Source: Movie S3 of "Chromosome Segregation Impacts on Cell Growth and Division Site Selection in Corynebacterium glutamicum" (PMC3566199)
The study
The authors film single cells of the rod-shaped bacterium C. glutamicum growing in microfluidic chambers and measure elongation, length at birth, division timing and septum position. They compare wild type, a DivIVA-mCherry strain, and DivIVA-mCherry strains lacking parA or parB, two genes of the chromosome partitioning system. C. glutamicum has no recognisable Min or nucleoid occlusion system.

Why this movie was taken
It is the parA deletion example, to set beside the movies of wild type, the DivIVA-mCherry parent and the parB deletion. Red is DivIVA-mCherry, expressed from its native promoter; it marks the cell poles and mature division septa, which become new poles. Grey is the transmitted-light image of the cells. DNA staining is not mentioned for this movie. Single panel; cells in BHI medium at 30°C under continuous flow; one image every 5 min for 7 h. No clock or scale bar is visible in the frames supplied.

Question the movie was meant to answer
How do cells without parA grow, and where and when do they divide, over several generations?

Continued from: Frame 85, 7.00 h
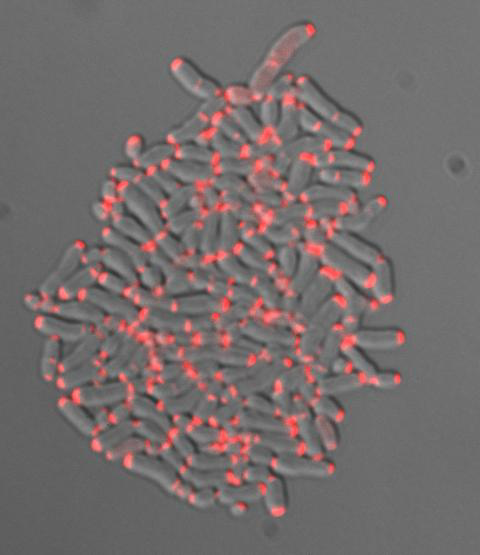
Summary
*C. glutamicum* builds new wall at its poles, where DivIVA recruits the elongation machinery. DivIVA also enters each maturing septum, so every division creates two new poles. Without ParA, this cycle kept running: eight cells at 0.00 h became a crowded colony of well over a hundred by 7.00 h, with DivIVA-mCherry at the poles of nearly all resolvable cells. Growth was slower than in the tagged parent's movie: colony area doubled in about 1.4 h over the first 3.5 h, against about 1.0 h, and in about 2.5 h over the last two hours. DivIVA bands usually led to abrupt, bending separation within 15–30 minutes, but one near-pole septum took about an hour (5.00–6.00 h).

Placement was the unreliable step. Septa formed near midcell, off-centre, or almost against a pole, sometimes cutting off nearly round minicells (by 1.42, 2.00 and 2.33 h). The large sisters kept growing and dividing, as did many short daughters; the roundest minicells barely lengthened. In other work, *C. glutamicum* without parA makes DNA-free cells and misplaces septa (PMC3989709), so mispositioned DNA probably misdirects septation, though DNA was unseen here. The topmost cell stopped lengthening at about 5.6 h with an uncut septum.

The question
Largely answered. Cells without parA elongate, keep DivIVA at their poles and divide repeatedly, but septum position varies widely between cells, between sisters and between cycles of one lineage. The off-centre septum at 0.00 h, the polar cuts at 1.42, 2.00 and 4.42 h, and the near-midcell band at 5.33 h show this range. In the parent movie, divisions visible at the colony edge fell mostly near the middle and no round minicells were evident, so the tag alone does not explain the defect. Timing varies too: the topmost lineage made bands at about 1.08, 2.00, 2.92 and 3.92 h, took progressively longer to split (about 15 to 30 minutes), then paused about 75 minutes; minicells did not visibly divide. Crowding hides later divisions, single-cell elongation was not measured, and each strain is one movie.

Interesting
1. Sisters often placed septa differently at similar times (2.92–3.25 and 3.58 h). Division timing may depend on growth or replication rather than on septum position. Moderately sure of the observation. Test: track FtsZ, an origin marker and DNA together across many sister pairs.

2. The roundest minicells kept polar DivIVA but barely grew, so DivIVA at a pole seems insufficient for sustained elongation. Missing DNA is likely but unproven; short daughters that do grow may hold a chromosome. Test: stain DNA and label new wall with fluorescent D-amino acids.

3. The topmost cell stopped lengthening with its near-midcell septum uncut, after successively slower divisions. Signal rose throughout its small neighbour from about 5.6 h and along its own body from about 5.8 h, and in a few cells elsewhere. A septum closing over trapped DNA could cause damage and arrest, but the spread signal could also be autofluorescence of dying cells. The arrest is fairly sure, its cause a guess. Test: a DNA-damage reporter, a non-red viability dye and an untagged parA deletion.

